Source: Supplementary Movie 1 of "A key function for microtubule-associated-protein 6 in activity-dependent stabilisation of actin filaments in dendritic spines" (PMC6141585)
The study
The authors ask whether MAP6 has a role at dendritic spines and in the actin cytoskeleton, using cultured mouse neurons, MAP6 knockout mice and purified proteins.

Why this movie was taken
It is an acceptor photobleaching FRET test in hippocampal neurons after 2 days in culture, stained with TRITC-phalloidin, which labels actin filaments (the acceptor, not shown). Left: neuron transfected with GFP alone (control). Right: neuron transfected with GFP-tagged MAP6-E, a MAP6 isoform. Only the donor (GFP) channel is shown, in pseudo-colour: black-violet is low intensity, yellow is maximum. Images were taken before and after the acceptor was bleached with five full-power scans of a 561 nm laser; labels read "Pre bleaching" and "Post bleaching". Arrowheads mark the growth cones where the acceptor was bleached. In this method, donor intensity before and after bleaching is compared to judge whether donor and acceptor are very close together. These are still images shown in sequence, with no clock. Scale bars 20 µm.

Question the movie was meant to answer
Does donor fluorescence in the bleached growth cones differ before and after acceptor bleaching, for each construct?

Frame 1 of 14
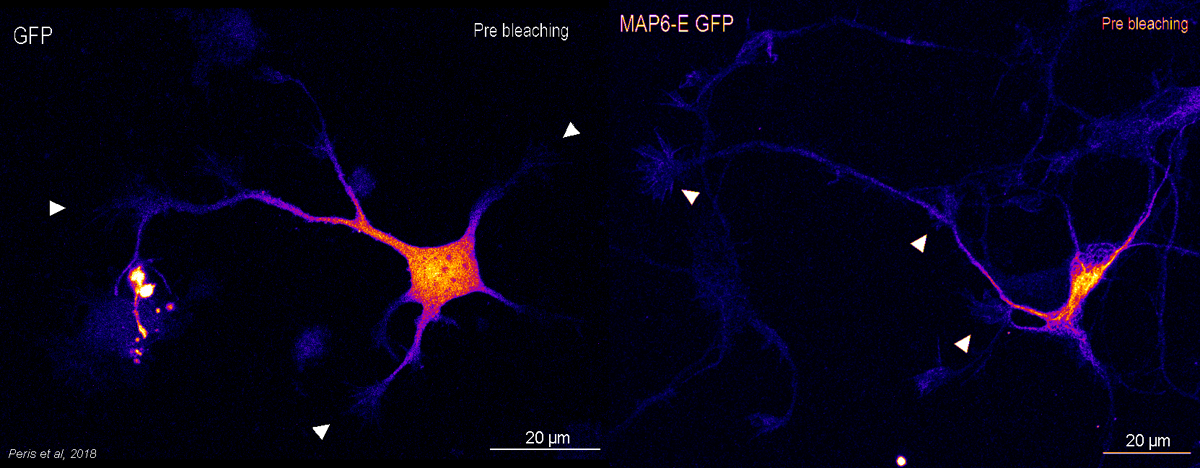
These are young hippocampal neurons, two days in culture, extending neurites from the cell body. Each neurite ends in a growth cone, where an actin-rich fringe of filopodia and lamellipodia explores the substrate while microtubules fill the shaft and reach into the cone's centre. Phalloidin staining normally means the cells are fixed, so proteins should be held in place and any later change should reflect donor photophysics rather than growth or transport.

Free GFP has no known cytoskeletal partner and fills the cytoplasm: it is strongest in the thick cell body and fades along the thinning neurites, leaving the marked cones barely visible. MAP6-E-GFP is distributed differently. It forms fine curved strands in the cell body and lines the proximal neurite shafts, as expected for a protein on microtubules. Whether it reaches the cones is less clear. The most distant marked cone shows faint radial ribs, probably along filopodial actin bundles, but the marked cones are no brighter than unmarked cones and neighbouring cells, some probably untransfected, so background may supply part of this signal.

MAP6 binds actin in growth cones once CaMKII phosphorylates it (PMC8131560), but overlap here cannot show molecular contact. If MAP6-E lies within roughly 10 nm of phalloidin-labelled filaments, TRITC is already draining energy from GFP, and destroying TRITC should brighten the donor; free GFP should not respond. These dim cones are the baseline, and their dimness alone does not demonstrate quenching.

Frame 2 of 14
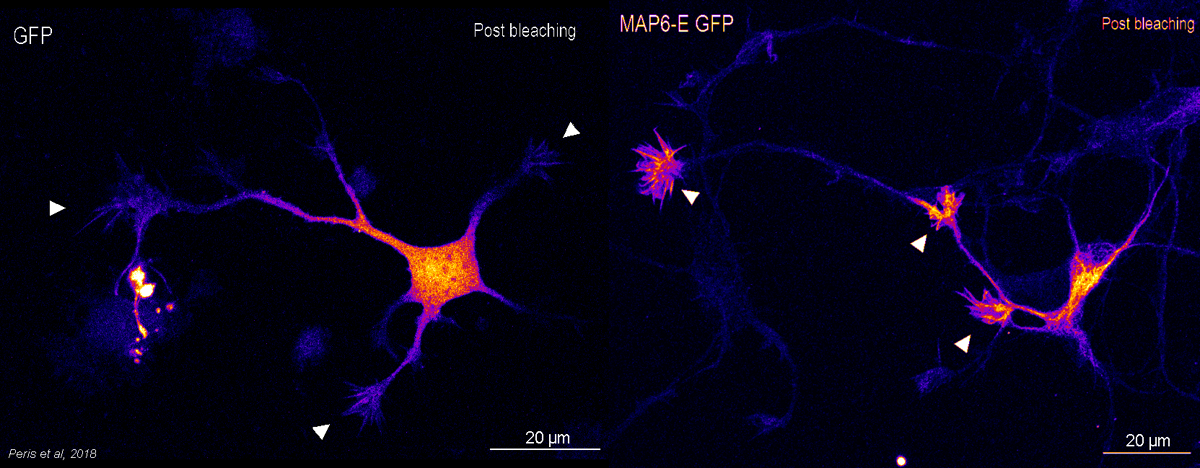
MAP6-E-GFP in the three bleached growth cones becomes about five to seven times brighter once TRITC is destroyed, as expected if phalloidin-labelled actin had been draining its energy. The radial filopodial ribs and their roots end up brightest, but the areas between them gain by much the same factor. Around the middle cone the neurite shaft running through it brightens about fivefold too, and this stops abruptly along a continuous process. That edge probably marks the limit of the bleached area, so dim shafts beyond it say nothing about whether their MAP6-E lies near actin. Cone shape is unchanged and unmarked cones rise only about a tenth to a fifth, which argues against growth or protein delivery. A small unmarked patch of the MAP6-E cell body also brightens by about half, perhaps from a slight focus change.

Contrary to my expectation, the free-GFP cones rise roughly two- to fourfold from a very low baseline, revealing their filopodia, while the cell body holds steady. The absolute gain is about a quarter of MAP6-E's. Chance proximity could hardly quench most of a free protein, so part of the rise may be a TRITC photoproduct leaking into the donor channel, or another bleaching effect. If staining and bleaching were comparable, the larger MAP6-E gain still favours nanometre-scale proximity to actin. It does not prove direct binding or give a FRET efficiency.

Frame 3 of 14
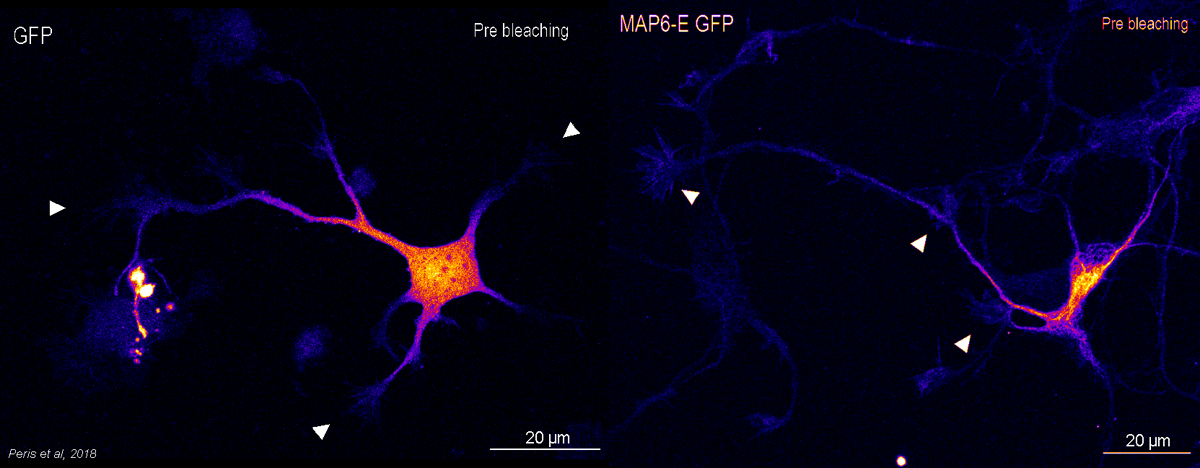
The neurons have not changed: the sequence has returned to the very same pre-bleach image, so the dimming of the cones is not quenching coming back or MAP6-E leaving. Bleached TRITC does not normally recover, and an identical image carries no new measurement.

Running the comparison backwards does show that the MAP6-E cone furthest from the cell body already carries faint radial ribs, in the same positions as those that shine after bleaching. Some MAP6-E was probably in place along these likely actin bundles beforehand, although unmarked cones on neighbouring processes are just as faint, so background or TRITC leakage could contribute. The ribs and the areas between them differ in brightness by about the same factor in both states. The ribs' larger absolute gain therefore reflects more signal there to begin with and gives no evidence of closer contact with actin.

The curved MAP6-E strands arching over the cell body have nearly the same brightness in both states, a useful reference for the unbleached, probably microtubule-bound pool, even though a patch beside them was brighter after bleaching. Free-GFP filopodia nearly vanish again, but seeing the same picture twice does not independently confirm the control's rise.

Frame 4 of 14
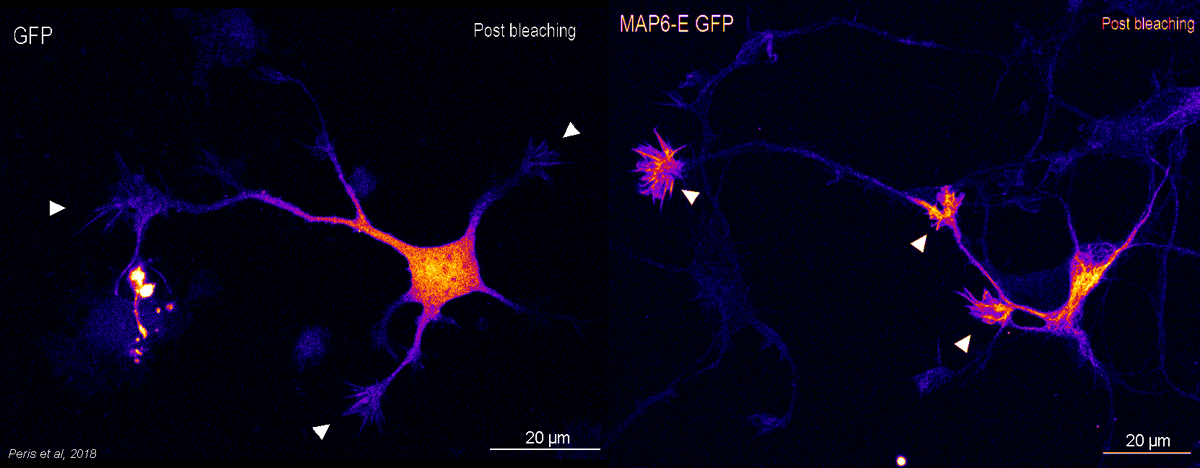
The neurons are doing nothing new here: the sequence has returned to the identical post-bleach image, so this is the same comparison repeated, not a second bleach or an independent replicate.

The MAP6-E response extends beyond the filopodial ribs. In the cone furthest from the cell body, the thin veil between ribs brightens by about the same sevenfold factor, and the ribs continue inward toward the cone's centre. MAP6-E is therefore probably close to the lamellipodial actin meshwork as well as to bundles. The shaft entering that cone stays dim, but it was probably not bleached: the neurite passing through the middle marked cone responds strongly. The response is therefore not limited to the actin-rich fringe.

In the control, filopodia emerge most clearly, yet the body of the cone also brightens, and in one cone so does the stub of neurite leaving it. The steady neurite behind is likewise probably outside the bleach, so it cannot separate a TRITC photoproduct from chance FRET. Photoproducts do occur, but for two far-red dyes their brightness under blue excitation was too low to matter in the green channel (PMC11543600); TRITC may differ. The cause of the control's rise stays open. The same background could inflate the MAP6-E signal, but would explain its roughly fourfold larger gain only if staining or bleaching differed greatly between the cells.

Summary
Two-day-old hippocampal neurons extend neurites ending in actin-rich growth cones. The neurons are probably fixed, so the sequence compares two states rather than growth. It has no clock: odd frames show one image before acceptor bleaching, even frames one image after, the identical pair shown seven times.

Before bleaching, GFP fills the cell body and thins out along the neurites. MAP6-E-GFP forms curved strands in the cell body and lines the shafts, as expected on microtubules; faint radial ribs in the cones are no brighter than unmarked neighbouring cones. After TRITC is destroyed, MAP6-E-GFP brightens strongly in all three marked cones, on filopodial ribs and the veil between them alike, and in the neurite segment crossing the middle cone, without visible change in cone shape. Free-GFP cones also brighten, by a smaller amount. Unmarked cones barely change. A likely explanation is that TRITC on actin had been draining energy from nearby MAP6-E-GFP, within about 10 nm of labelled filaments, but the control shows that some of the rise may have another cause.

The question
Yes: donor fluorescence in the bleached cones differs for both constructs, but unequally. Read back from the colour scale, MAP6-E-GFP rises about five- to sevenfold in its three marked cones. Free GFP rises about two- to fourfold in its three, from a very low baseline, and gains roughly a quarter as much signal. Cell bodies stay within a few percent overall. These are display values, not FRET efficiencies. The large MAP6-E response supports close proximity to actin, not direct binding, and the control's rise is too large to ignore. One cell per construct and an unseen acceptor channel leave staining and bleaching extent unknown. Repeating the pair adds no replication.

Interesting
First, two of the responding MAP6-E cones sit beside the long neurite rather than at its tip, and before bleaching they were as dim as neighbouring processes. They could be emerging branches, or cones of other, perhaps untransfected, neurites, in which case their brightening would not be FRET from MAP6-E. I have low confidence. Tracing them with a cell-fill marker, and bleaching cones of untransfected neurons, would decide.

Second, MAP6-E may occupy two pools, microtubule-like strands in the soma and shaft and actin-associated ribs in the cone. Low to moderate confidence: the shaft inside one bleached area responded too, so the movie does not separate a microtubule pool from an actin pool there. CaMKII phosphorylation is known to move MAP6 from microtubules to actin (PMC8131560), so the molecules might exchange. Bleaching equal areas of shaft and cone, with tubulin co-staining and binding-deficient mutants, could distinguish these.

Third, free GFP brightens in the bleached cones. The rise is clear, its cause uncertain: TRITC photoproduct, chance FRET or another bleaching effect. The unchanged neurite behind was probably not bleached and cannot decide. Bleaching phalloidin-stained, untransfected cones would reveal photoproduct; donor lifetime imaging before any bleaching would test FRET independently and show how much of MAP6-E's gain is genuine.

